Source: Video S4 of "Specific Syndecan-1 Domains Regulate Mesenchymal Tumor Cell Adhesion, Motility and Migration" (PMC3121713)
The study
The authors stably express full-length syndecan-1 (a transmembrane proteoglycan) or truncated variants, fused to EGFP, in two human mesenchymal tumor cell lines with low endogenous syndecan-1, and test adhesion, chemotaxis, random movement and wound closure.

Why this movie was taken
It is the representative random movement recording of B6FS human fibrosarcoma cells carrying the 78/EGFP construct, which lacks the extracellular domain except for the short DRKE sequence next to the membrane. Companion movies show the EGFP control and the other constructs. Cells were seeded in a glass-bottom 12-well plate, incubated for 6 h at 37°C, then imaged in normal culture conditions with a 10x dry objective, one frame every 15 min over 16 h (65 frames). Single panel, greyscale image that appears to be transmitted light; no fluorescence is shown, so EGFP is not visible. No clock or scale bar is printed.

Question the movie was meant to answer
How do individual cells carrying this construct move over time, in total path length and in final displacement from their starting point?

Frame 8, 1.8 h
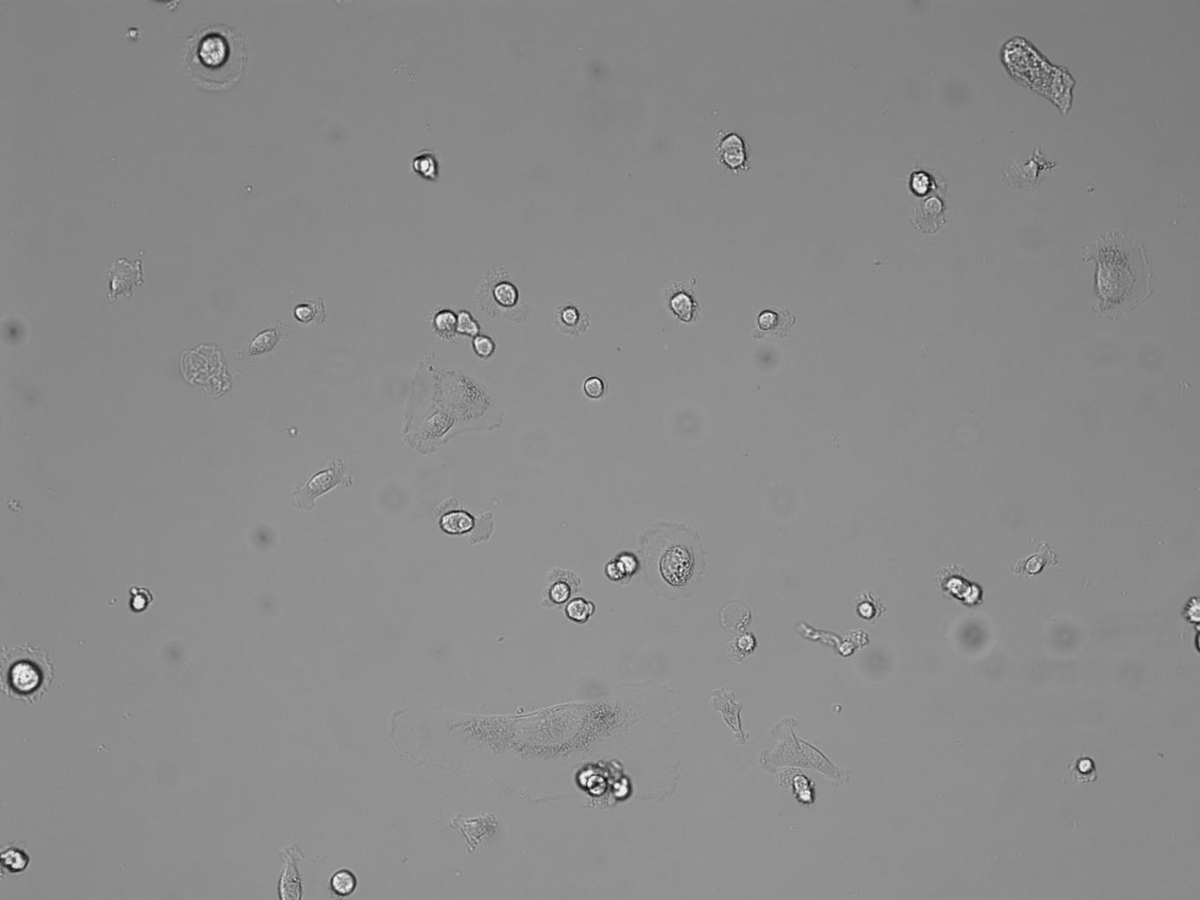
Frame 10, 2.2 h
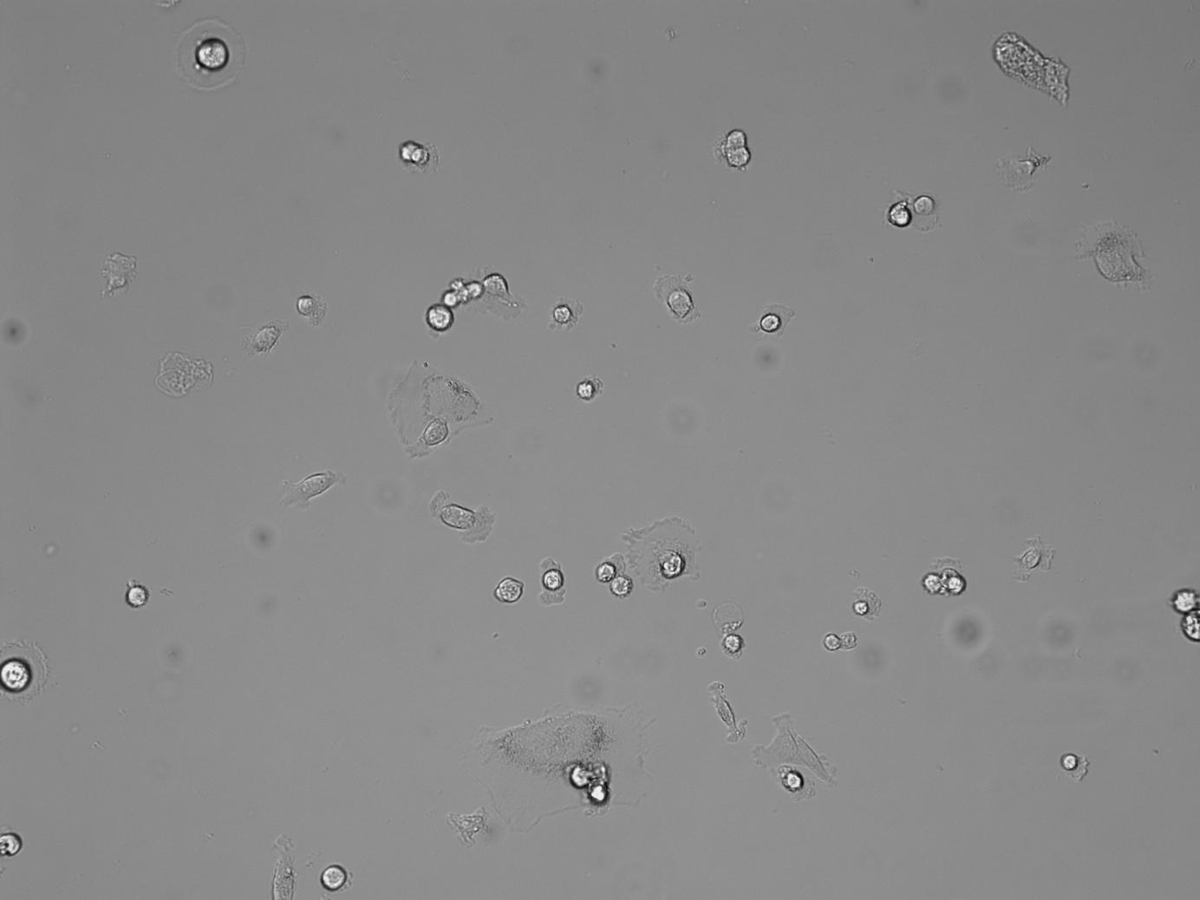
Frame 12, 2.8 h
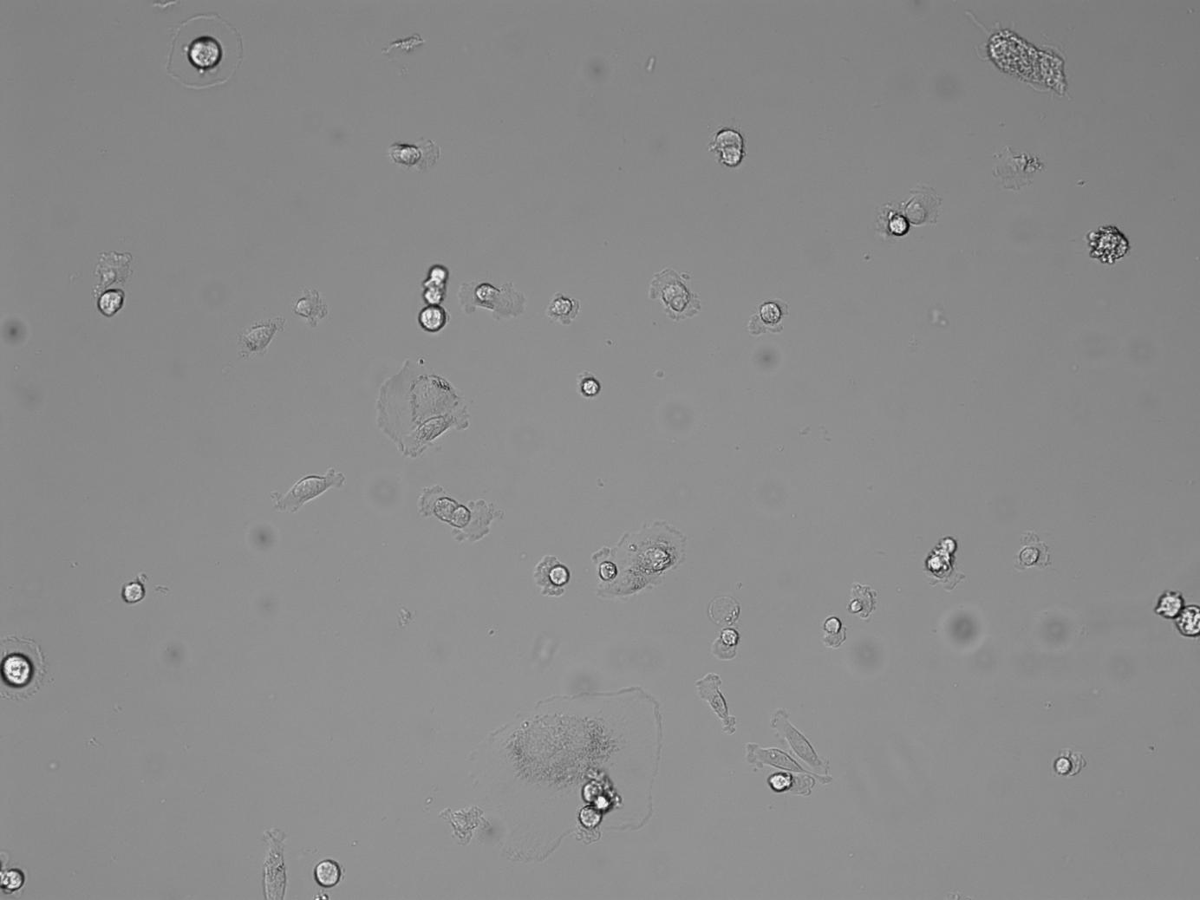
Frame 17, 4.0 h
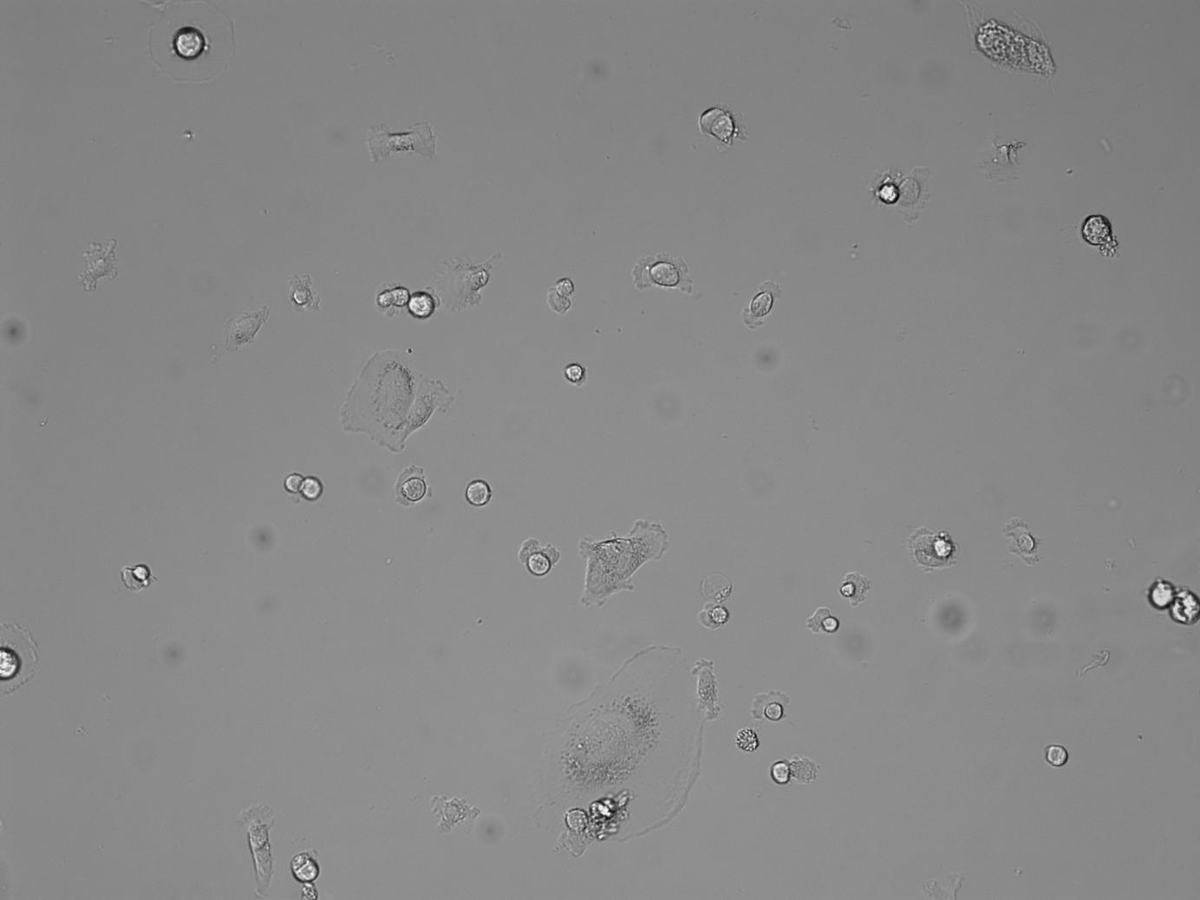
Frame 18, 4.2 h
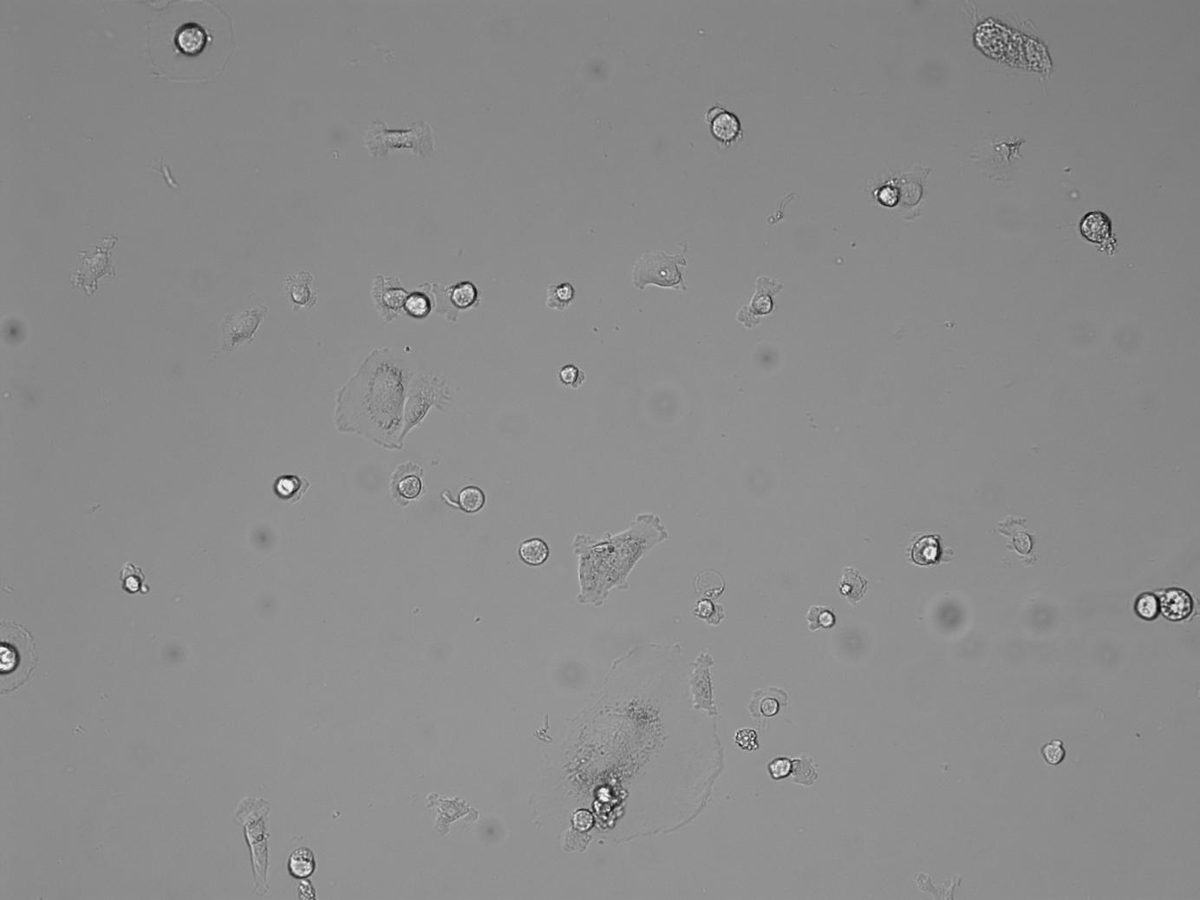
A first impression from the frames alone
Clump of probable dead cells turns into dark granules that stay with the giant cell's nucleus. Seen: bright, out-of-focus spheres overlie the lamella by about 1.2 h, lie against the nuclear region from about 4 h, lose their separate outlines between 6 and 8 h, and become a compact rosette of dark granules that stays at the nuclear pole to 16 h. Established: non-professional phagocytes, including some tumor cells, can engulf dying neighbours. Inference: progressive loss of round outlines while position is kept fits engulfment and digestion better than debris resting on top, though firm surface attachment remains possible.

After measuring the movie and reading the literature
Dying cells balloon while lying on giant cell
A clump of rounded cells on one very large tumour cell does become a patch of dark granules, but of the three round cells seen in it at about 5 to 6 h, two lost their outlines as clear balloons appeared in their place and one was alive and crawled away, so being eaten and digested is not shown.

Location in depth and mode of death could not be tested: the movie is transmitted light only. What follows concerns one clump on one giant cell.

A very large, flat fibrosarcoma cell shares the field with a loose clump of bright spheres and debris. The first reader saw the clump become dark granules beside the nucleus and favoured engulfment and digestion.

The change is real. Spheres lie on the lamella by about 1.2 h, reach the pole of the nuclear region by 4.25-4.75 h, and a granular patch remains to 16 h. Very bright pixels in the clump fall from 241 to 21. The field drifts by about 160 px, so 'staying put' needs correction.

The details weaken digestion. Of three round objects in the clump at 5.25-6.25 h, one is alive: it spreads, rounds again and leaves as a polarised cell. Granular material was already there by 3.5-4.25 h. The other two spheres, 2 of 2, give way to clear balloons with granular residue beside them, one at 6.5-7 h and one at about 11 h; neither is seen being enclosed. A ring fit gives radius 10 px before and 15 px after the first swelling, but after frame 27 it found a ghost-sized ring in only one frame. A similar balloon with a dense cap lies elsewhere in the movie with no spread cell beneath it, already ballooned at the start. Textured area stays near 4000 px from 4 to 16 h, a weak argument because host granules overlap.

In three of four other movies one corpse or pair was followed while it travelled with spread cells, and none was taken up: EGFP, full-length, where the sphere is outside when its carrier rounds up, and RMKKK. The 77 movie is too defocused. None showed the whole sequence.

Some evidence goes the other way. Two corpses without a spread cell under them did not balloon; one kept its round outline for 8.5 h. The clump's texture was less stable than theirs, though background scored almost as the clump did. The patch ends in similar focus to the host's granules. Partial uptake of fragments therefore stays open.

The best reading, about 65%, is that attached dying cells ballooned and lysed on the giant cell and left adherent remnants. The source paper does not discuss this in the passages and figure seen. Ballooning of uncleared cells and uptake of necrotic cells by non-professional phagocytes are both published, so interest is low.

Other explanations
1. Whole-cell engulfment and digestion (about 12%). For: granules end perinuclear and in host focus; known competence of non-professional phagocytes; the comparison corpses off the giant cell kept an outline. Against: 0 of 2 spheres seen enclosed; no cup or crescent nucleus; abrupt ballooning at two separate times; area constant. A swollen phagosome could mimic a ghost and is not excluded.
2. Lysis outside, then partial uptake of fragments (about 18%). For: late mixing of clump and perinuclear granules at frames 46-65. Nothing here tests it.
3. Host vacuoles or granules only (about 3%). Against: debris was visible off the lamella at frame 1.
4. Focus or drift artefact as sole cause (about 2%). Drift is real, but neighbours stay in focus while single spheres balloon.

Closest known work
Nearest: PMC5216131 (opened by passages): uncleared apoptotic cells in vitro go on to secondary necrosis with membrane ballooning. Same: morphology. Differs: other cells, induced death, markers. Left as new: only that it happened on one giant B6FS cell, with remnants staying attached.
PMC6695441 (opened by passages): 21 normal cell lines engulf necrotic cells of the same kind, shown with dyes. PMC7864402 (opened by passages): stages of uptake by z-stack, with crescent nucleus and tubulin ring as criteria; lower rates in mesenchymal than epithelial cells. PMC6796833 (opened by passages): NIH3T3 and L929 cells engulf peers that already lost membrane integrity, which keeps rival 2 open. PMC6288192 and PMC8720079 (search results only): gasdermin E in secondary necrosis.

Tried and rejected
Pattern correlation over 15 and 60 min (rigid debris or stirred cytoplasm?): clump 0.47/0.24, lone corpses 0.80-0.85/0.54-0.73, perinuclear granules 0.21/0.16, empty background 0.40/0.39. Because background scored near the clump the test is uninformative; taken at face value the clump is less rigid than free corpses, which goes against simple inert debris. Ring fitting inside the clump: mostly locked onto granules. Co-movement with the nucleus: both move little late in the movie after drift correction, nucleus read by hand; not decisive. Tracking a presumed fixed smudge failed (correlations 0.2-0.4). A lower-right cell with dark internal granules (frames 49-65) entered the field already granular; its origin is unknown.

